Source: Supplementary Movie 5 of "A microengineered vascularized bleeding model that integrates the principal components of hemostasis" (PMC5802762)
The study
The authors build a microfluidic channel lined with living human endothelial cells, use a pneumatic valve to tear an opening in its side, perfuse human whole blood and film what happens under flow.

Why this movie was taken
It examines phosphatidylserine (PSer), a membrane lipid on which coagulation enzymes can assemble when it is exposed on a cell's outer surface. Healthy-donor blood was perfused at 500 s⁻¹ after mechanical injury. Blue is a plasma membrane stain on the endothelial cells (probably HUVECs, the standard venous condition); red is annexin V, which binds exposed PSer; green is anti-CD41, marking platelets. After a title card there is one merged fluorescence panel without brightfield: the endothelialized vascular channel (150 µm wide) runs horizontally across the upper part, with the wound/outlet side below. Confocal images were taken at about 6 per minute, with a clock in seconds reaching 1740 s; whether zero is the moment of injury is not stated. No scale bar is visible in the frames supplied.

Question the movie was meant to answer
On which cells does annexin V label appear after the injury, where, and how does it change with time?

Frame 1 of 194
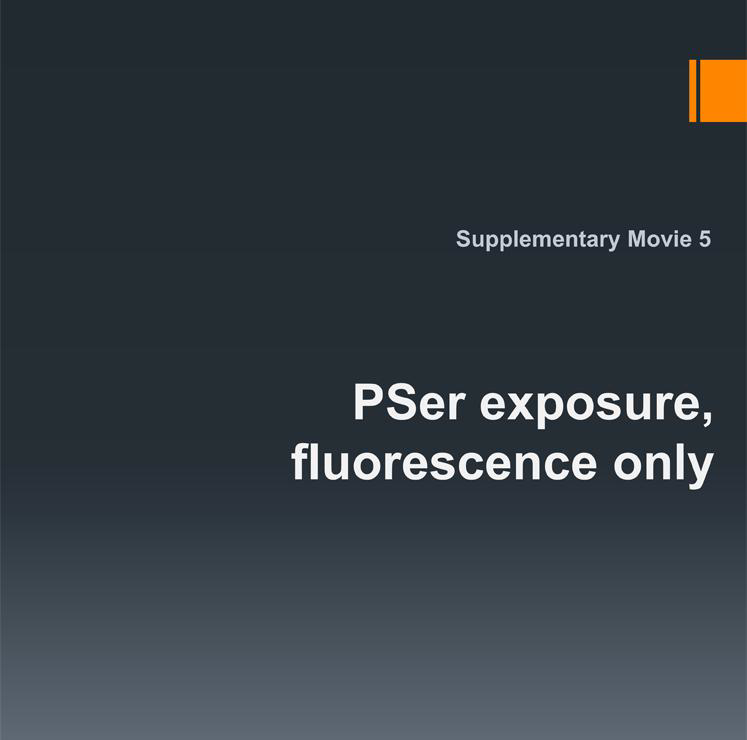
The system is a miniature bleeding vessel: a living endothelial monolayer, probably HUVECs, lines a 150 µm channel whose side can be torn open by a pneumatic valve, so that perfused human whole blood escapes through the wound. Intact endothelium normally keeps blood fluid by presenting an anticoagulant surface and covering the matrix beneath it. From other work, a breach exposes collagen and tissue factor; platelets adhere through von Willebrand factor and collagen receptors, then aggregate through αIIbβ3, the integrin whose αIIb subunit is CD41, while thrombin forms and fibrin stabilises the plug.

Phosphatidylserine links these arms. Resting cells hold it in the inner membrane leaflet using ATP-driven flippases; strong, sustained calcium entry activates scramblases (TMEM16E and TMEM16F in HUVECs, PMC10231993), and apoptosis or membrane rupture can also expose it. Outside, it provides a docking surface for the tenase and prothrombinase complexes. Annexin V therefore asks which cells offer that surface: CD41-positive platelets, membrane-stained endothelium, or both. It reports accessible lipid, not thrombin itself, and on a torn cell it may reach the inner leaflet.

This frame is only the title card, announcing PSer exposure by fluorescence, so the starting state of endothelium, platelets and wound cannot yet be judged.

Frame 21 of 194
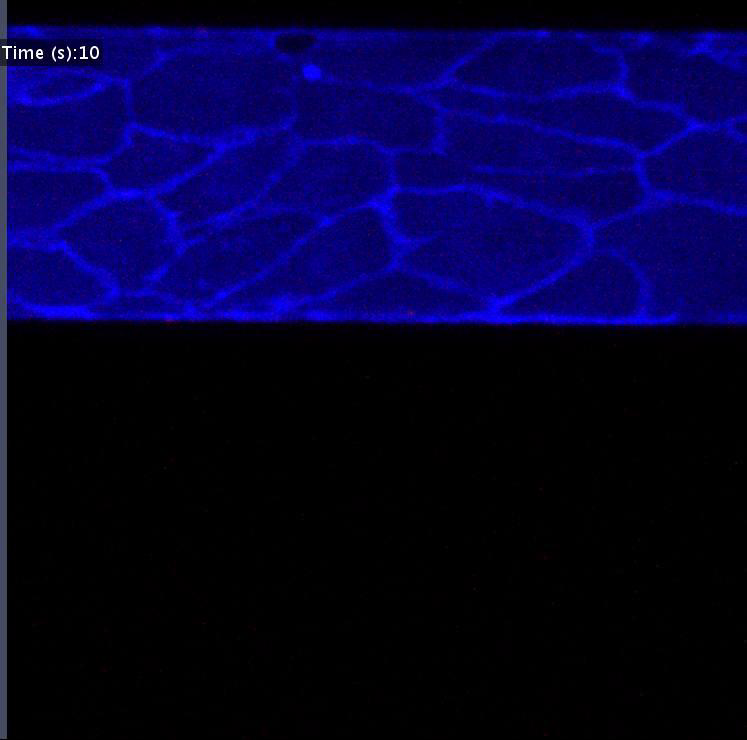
At 10 s the endothelium is still a quiescent, continuous barrier. Membrane stain outlines closely apposed polygonal cells, many elongated along the channel, and their borders continue to the wound-side wall, where no break can be made out. The injury has therefore probably not happened yet, although a tear outside this plane would be missed.

Annexin V is nearly absent, apart from a few faint specks at the wound-side wall, so most endothelial cells expose little phosphatidylserine. Their flippases are probably keeping it in the inner leaflet. This makes a useful baseline, since widespread annexin V later could not be blamed on a monolayer already dying at the start. One small unstained gap near the opposite wall, beside a compact bright body, may be a local defect or a detaching cell, but it carries no evident annexin V.

No CD41-positive platelets have accumulated, and the outlet side is empty. Red cells are unlabelled here, but the companion brightfield recording of this same field shows a dense stream already filling the channel, so blood is touching the endothelium and platelets are simply not being held.

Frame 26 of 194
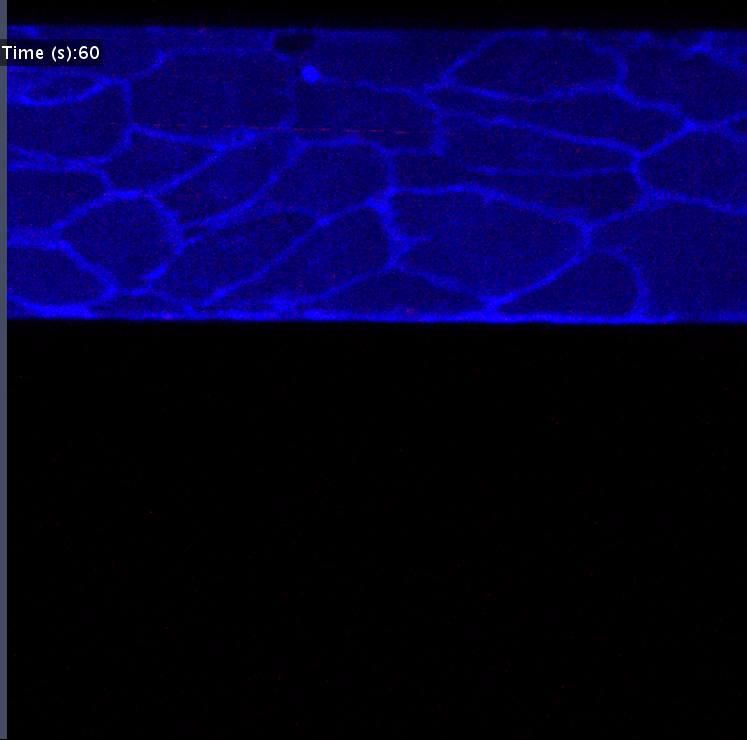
The endothelium holds its barrier through the first minute: cell borders keep the same arrangement up to the wound-side wall, with no opening in view. Annexin V still labels almost no endothelial membrane. The few faint specks at that wall stay put without spreading, so they are probably small attached fragments or local damage rather than the start of a wave of exposure. The gap near the opposite wall and the rounded body beside it also persist, which argues against rapid detachment.

At 60 s a thin broken annexin V trace runs along the channel, absent from neighbouring times and following no cell border, as expected if a phosphatidylserine-bearing particle was carried past during the scan. It could be a microvesicle, an aged blood cell or clumped label. The companion brightfield recording shows blood streaming through the channel all this time, so the trace marks a labelled passenger and not the start of flow. With blood flowing for a minute and no CD41-positive platelets captured, the endothelium is behaving as a non-adhesive surface.

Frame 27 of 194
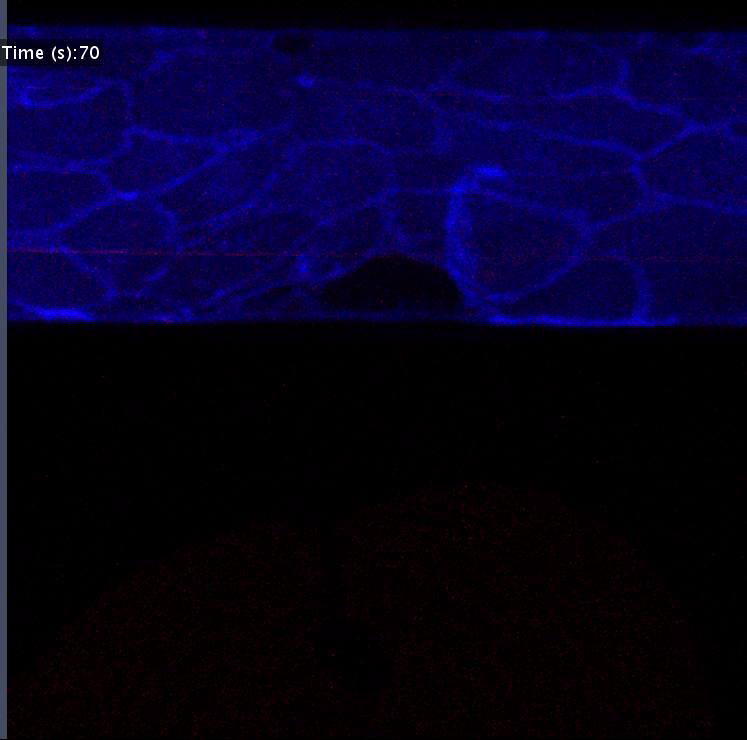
The endothelial barrier fails between 60 and 70 s, so clock zero was not the moment of injury. At the wound-side wall, an unstained gap opens that largely matches the footprint of one wall-side cell, suggesting that the sheet separated mainly along cell junctions. Beside it, a thick membrane-bright band now lies across a neighbour that had no such band before, probably the displaced cell or sheet edge folded back. Such an abrupt change fits mechanical tearing by the valve better than active contraction or apoptosis.

The outlet side gains a faint, dome-shaped haze in the annexin V channel. It is unlikely to be leaked blood: in the companion brightfield recording the outlet holds loose fragments and a curved, dark-edged front at this place and no red cells, so the haze is more likely light scattered at an air–fluid boundary or at the moving valve. New streaks along the lumen again suggest passing particles.

Neither annexin V nor CD41 clearly outlines the gap yet. Phosphatidylserine exposure and platelet capture are therefore not detectable at the first sight of damage. Membrane stain also dims more widely, possibly through a focus shift.

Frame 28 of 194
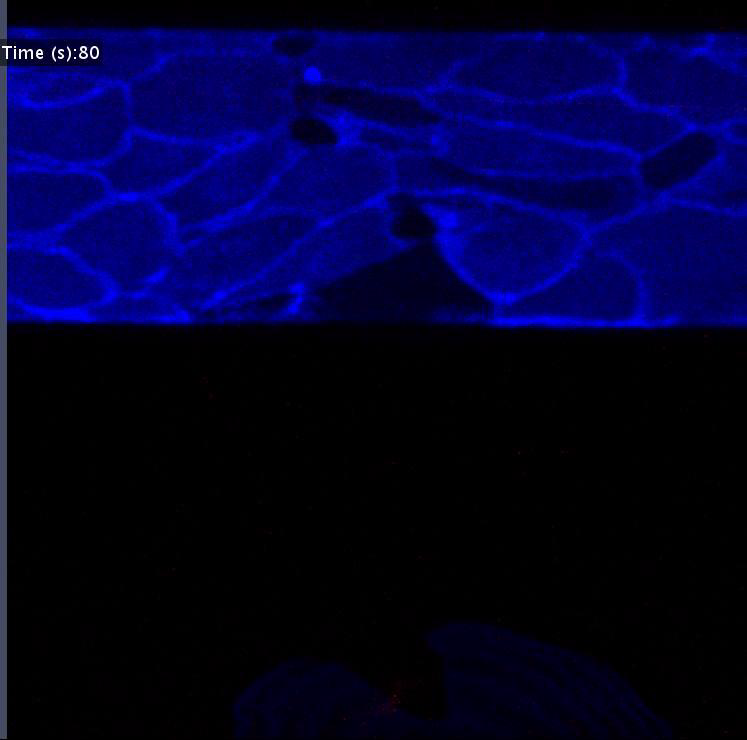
The endothelial sheet is still giving way, and the damage now reaches cells away from the gap. Between 70 and 80 s the wall-side gap widens into a roughly triangular defect with a rounder, darker opening at its apex. Deeper in the monolayer several cell-shaped areas lose membrane stain, one closely fitting a single cell's outline. They keep about 55–75% of their earlier signal, whereas the gap, its apex and a small oval hole keep only about 25–30%. The dim areas are therefore probably cells, or remnants, still lying there with damaged or thinned membrane, while the darkest places are true holes. Valve strain, shear or both could do this. The oval hole ends in an abrupt straight edge, suggesting movement during the scan, so its exact shape is uncertain.

The folded band beside the wound is gone, leaving a compact membrane-bright knot, probably retracted or rolled-up cell edge. Elsewhere, borders sharpen and keep their arrangement, favouring a focus shift as the cause of the earlier dimming.

Annexin V and CD41 cannot be judged at this moment: annexin V background falls across the whole field and the matching brightfield image is blank, so those channels were probably barely recorded. Faint striped lobes in the outlet fit scattered light from the same air–fluid boundary or valve.

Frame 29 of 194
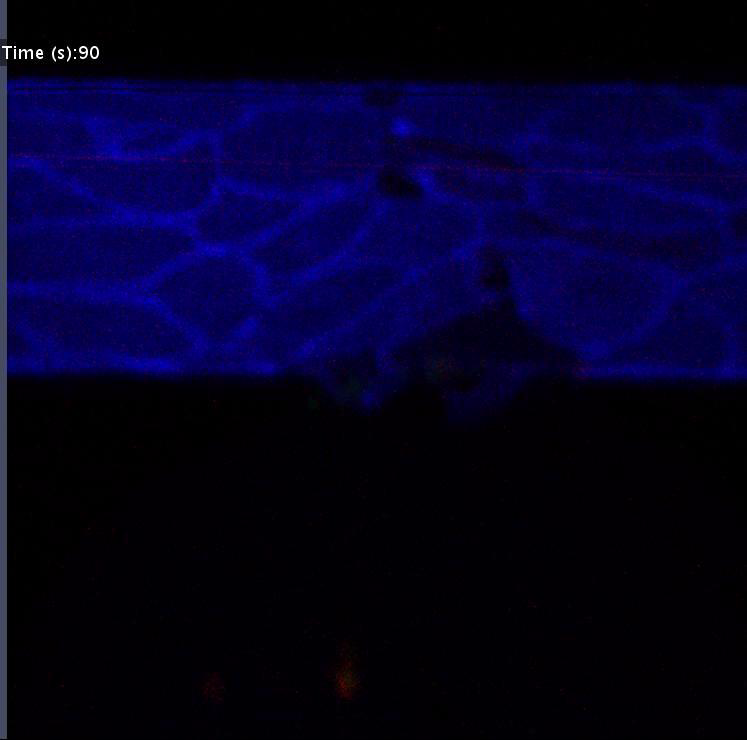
The wound now opens through the vessel wall, and bleeding has begun. Torn endothelium that stopped at the wall line at 80 s extends past it into the outlet side as faint membrane-stained flaps, probably pulled by the retracting valve, pushed by outflowing blood, or both. The companion brightfield recording, which showed no red cells in the outlet at 70 s, now shows them fanning out through the breach. The rest of the sheet has shifted as a unit with its cell borders in the same arrangement, so the view moved and the cells did not migrate; softer borders mean a focus change, so dimmer membrane is not stain loss.

CD41 makes its first faint appearance, on the torn flap and in the gap, where some annexin V lies with it. These may be the first platelets held by exposed matrix, but one frame cannot separate adhesion from transit. Farther into the outlet, a hazy patch carries both labels and a second mainly annexin V. The first coincides with a granular clump in brightfield, probably blood cells or wound debris lodged on the floor. Intact endothelium remains largely annexin V-negative, the lumen line again resembling a passing particle.

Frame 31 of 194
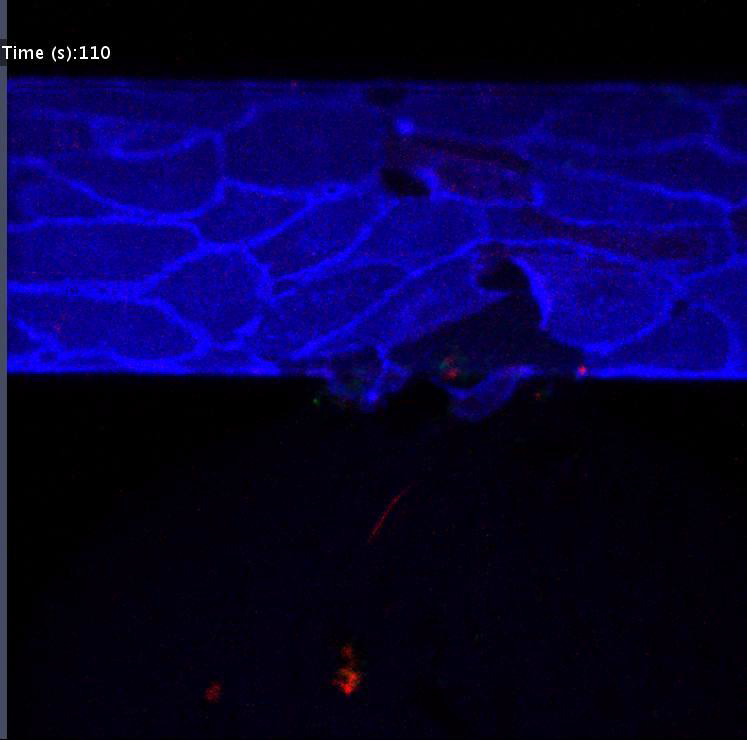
The injured endothelium has started to bind annexin V while the wound is bleeding freely. At 110 s faint annexin V covers the cell-shaped areas that lost membrane stain at 80 s and the membrane edge at the gap's apex, about 6–7 intensity units above negative neighbours. Exposure therefore becomes visible within roughly 40 s of the tear, and only on selected cells. A curved annexin V streak in the outlet, pointing back toward the breach, fits a phosphatidylserine-bearing particle carried out during the scan; the companion brightfield recording shows red cells pouring out around it.

The small CD41 deposits on the torn flap and in the gap keep their places from 90 s, so these are probably captured platelets rather than passing ones. Annexin V lies in or beside the gap deposit and at one wound corner, but this overlap cannot yet separate procoagulant platelets from platelets on damaged endothelium. The two outlet patches also stay put, as lodged material would. The unlabelled notch between the flaps is not empty: in brightfield a fragment sits there.

Focus returns at 110 s, so the brighter labels do not prove accumulation. The gap shows no clear further widening, and distant endothelium stays annexin V-negative, arguing against rapid spread.

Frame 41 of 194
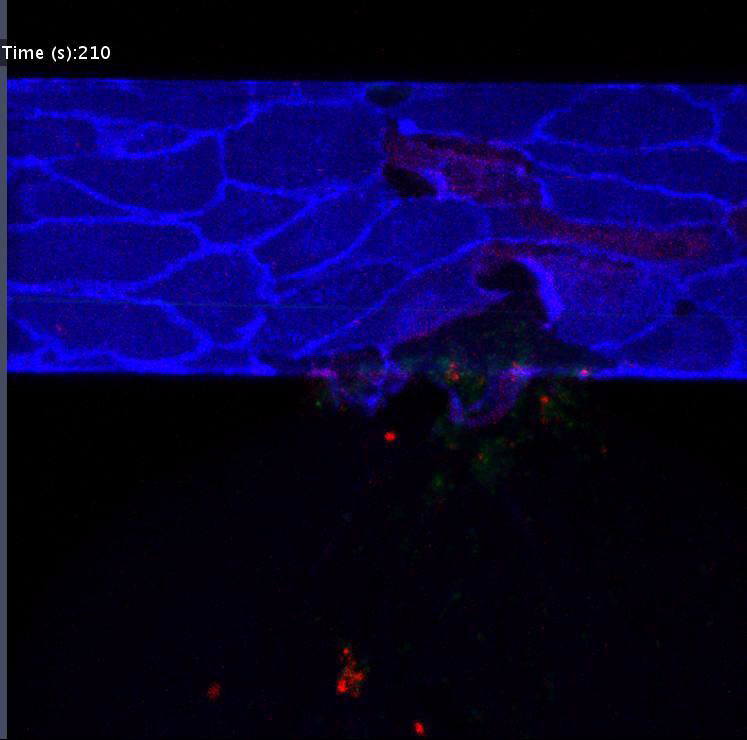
Two responses now separate: platelets build a plug while a few damaged endothelial cells expose more phosphatidylserine. CD41 spreads slowly from the first deposits over the gap and torn flap, then from about 130 s as loose clumps on the outlet side. Platelets are being captured faster than flow removes them, probably on matrix and then on each other. The companion brightfield recording still shows red cells escaping at 210 s, so this young plug leaks. Most CD41 carries little annexin V, only scattered puncta, so strongly procoagulant platelets seem a minority so far.

Annexin V rises steadily over whole endothelial cell-shaped areas: along the wound margin, on the torn flap, and in the patches deeper in the monolayer that lost membrane stain at 80 s. The injured cells are now about three times as bright as their neighbours. Negative neighbours across sharp borders argue for cell-by-cell damage, through calcium-driven scrambling or ruptured membrane admitting annexin V, rather than a spreading signal. These patches carry no more than a thin, faint CD41 line, so platelets do not explain their label. A faint CD41 patch farther along the opposite wall is gone by 180 s, a sign that capture outside the wound can be reversible.

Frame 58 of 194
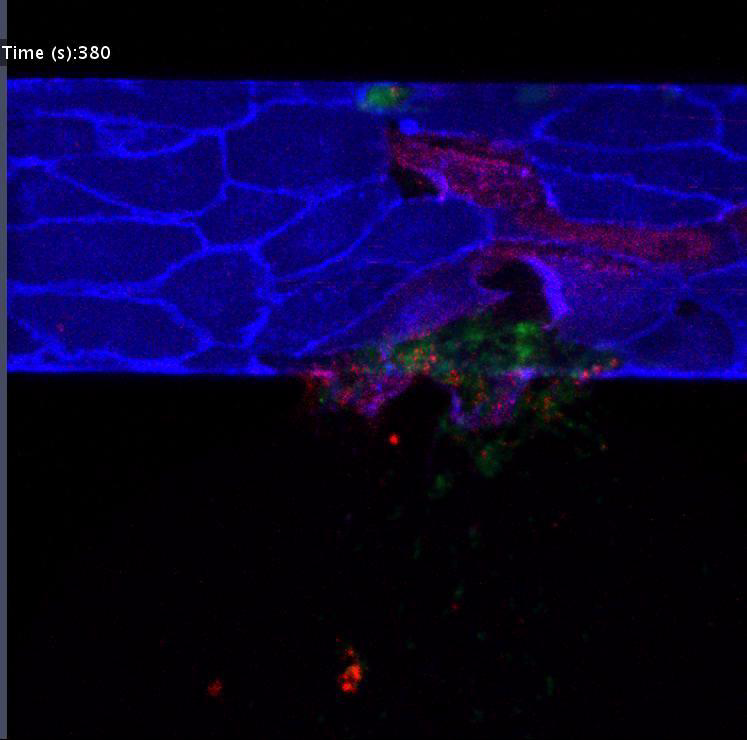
Bleeding stops in this interval. The companion brightfield recording shows the stream of escaping red cells thinning from about 240 s and motion in the outlet falling to background by about 290 s; here the faint outlet haze in the membrane channel fades over the same period. The plug thickens as this happens: CD41 more than triples inside the gap, advancing from the wall line toward its apex, while the outlet clumps change less after 260 s, so recruitment now favours the lumen side. The gap's apex still lacks label, but plug and trapped fragments evidently block outflow.

Phosphatidylserine exposure increases in two places. Annexin V puncta multiply within and beside CD41, from about 260 s at one wound corner and along the wall line. This probably marks a procoagulant platelet minority, though damaged cell fragments could contribute; the plug's core remains mostly annexin V-poor. The damaged endothelial cells roughly double their label above neighbours within the same borders, and cells flanking the gap gain weaker label. Distant neighbours stay negative, still favouring local injury.

Platelets also collect in the pre-existing gap near the opposite wall, growing from a trace at 210 s, and farther along that wall from about 250 s. Blood had been passing that gap all along, so capture there probably needed platelets or wall to become activated first.

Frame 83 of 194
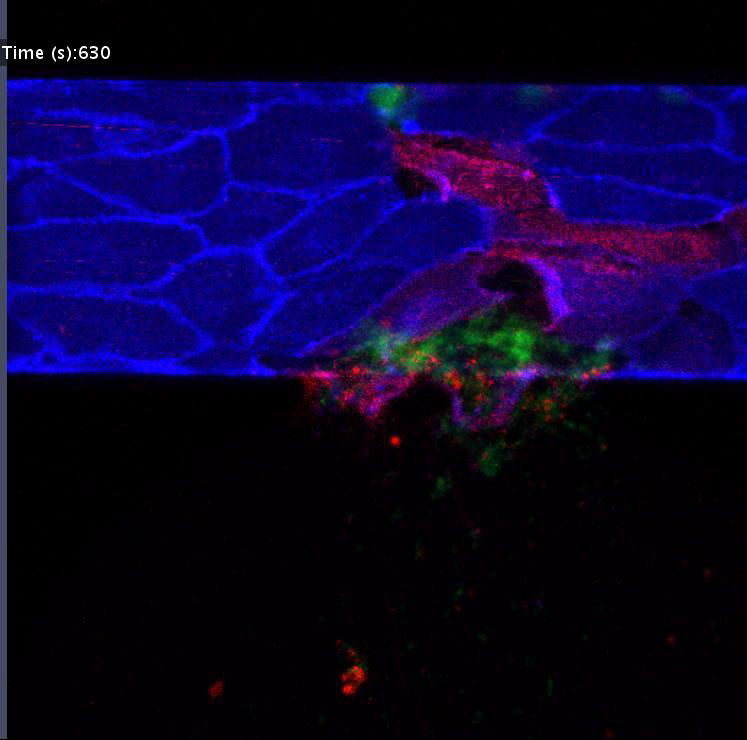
With bleeding stopped, the wound has shifted from rapid platelet recruitment to slow consolidation, while phosphatidylserine exposure keeps rising on cells already affected. CD41 brightens and edges slightly toward the gap's apex, but the plug's footprint barely expands and the outlet clumps hardly change. Activating signals may be weakening at the plug surface, and loss of flow through the wound would no longer carry platelets into it.

Annexin V strengthens across the damaged endothelial cells by about half above their neighbours, and on the gap-flanking cell it doubles from a low level, while most distant neighbours stay negative. Slow binding to lasting damage, continued scrambling, or both could explain this. A dimmer oval, probably the nucleus, becomes visible in the longest injured cell. Within the plug, annexin V puncta brighten mainly along the wall line and flaps, leaving the CD41-rich gap comparatively poor.

Another wall-side cell next to the wound loses membrane stain faster than distant cells yet gains little annexin V, so stain loss does not always bring exposure. CD41 at the plug flanks now overlies still-stained endothelium; the opposite-wall clump gains a little membrane signal of its own, perhaps trapped fragments. A streak along the lumen at 590 s suggests continuing flow past the plug.

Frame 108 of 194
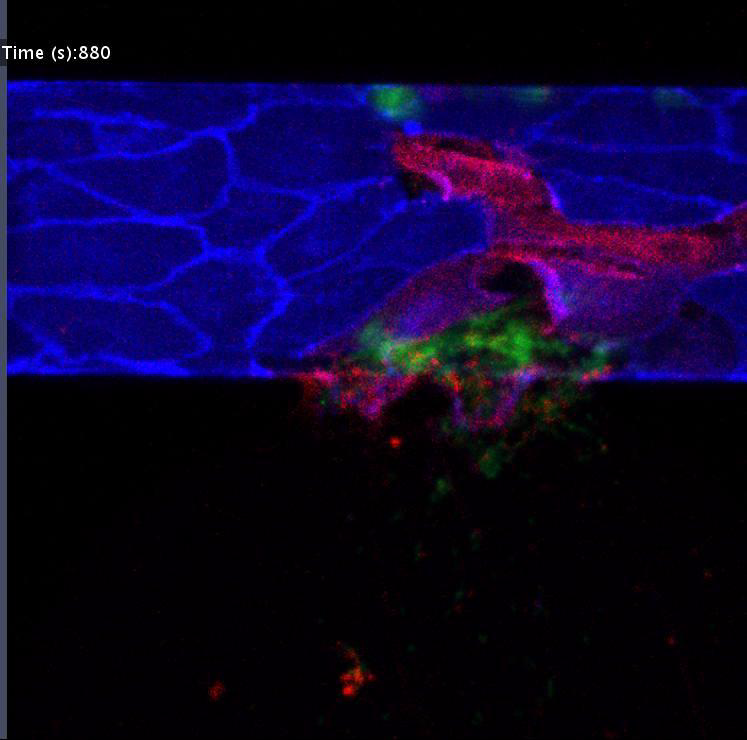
The plug stays closed while exposure deepens on the cells already damaged. Annexin V on the injured endothelial cells rises by about a third above their neighbours within unchanged borders, nearly as fast as in the previous interval, and the gap-flanking cell rises alongside. Distant neighbours remain negative 250 s later, which further argues against a diffusing death signal. In the longest injured cell the dimmer oval, probably the nucleus, persists within the label. This suggests a largely intact cell body still attached, perhaps with annexin V reaching internal membranes through a ruptured surface, though scrambling alone remains possible.

CD41 thickens a little in the gap, and its edge creeps toward the apex. A new CD41 deposit appears from about 750 s on the folded membrane edge beside the gap, so platelets are now adhering to damaged endothelium as well as in the defect. Small spots of annexin V overlap lie inside the CD41-rich core, so a few platelets there may be turning procoagulant, or trapped vesicles may be binding the probe; the core remains annexin V-poor compared with the wall line. The opposite-wall clump enlarges slightly, and a faint patch forms between it and the next.

A long annexin V streak at 840 s suggests the lumen is still perfused, and the companion brightfield recording shows no red cells escaping.

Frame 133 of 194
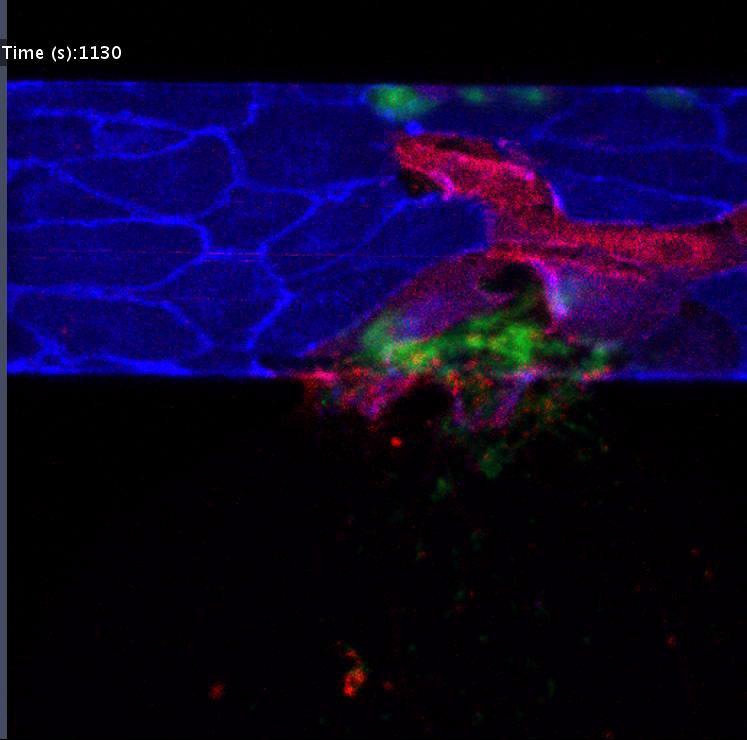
The wound's procoagulant surface is still growing, though more slowly: the same injured endothelial cells gain roughly another fifth in annexin V above their neighbours within unchanged borders, and the gap-flanking cell gains about a quarter. Distant neighbours remain negative. The slowing rise could mean probe binding is approaching saturation or that less new phosphatidylserine is becoming accessible. In mouse arterioles injured by laser, annexin V also built up on the vessel wall instead of the platelet mass but usually plateaued by 180 s (PMC10231993), so exposure or probe access lasts longer here. The oval in the longest injured cell remains clear, supporting a nucleus retained in an attached cell body, but not settling whether its membrane ruptured or scrambled.

Platelets are still being captured slowly on the lumen side. CD41 thickens in the gap, more than doubles over the folded edge beside it, and becomes just detectable in the apex by the end of the interval. It also strengthens along the opposite wall, where a patch fills in beside the first clump. These patches have little annexin V, so platelets probably adhere there without strong exposure, perhaps at small defects outside the focal plane.

Fresh annexin V streaks at 1130 s suggest that the lumen is still perfused, and the companion brightfield recording still shows no outflow.

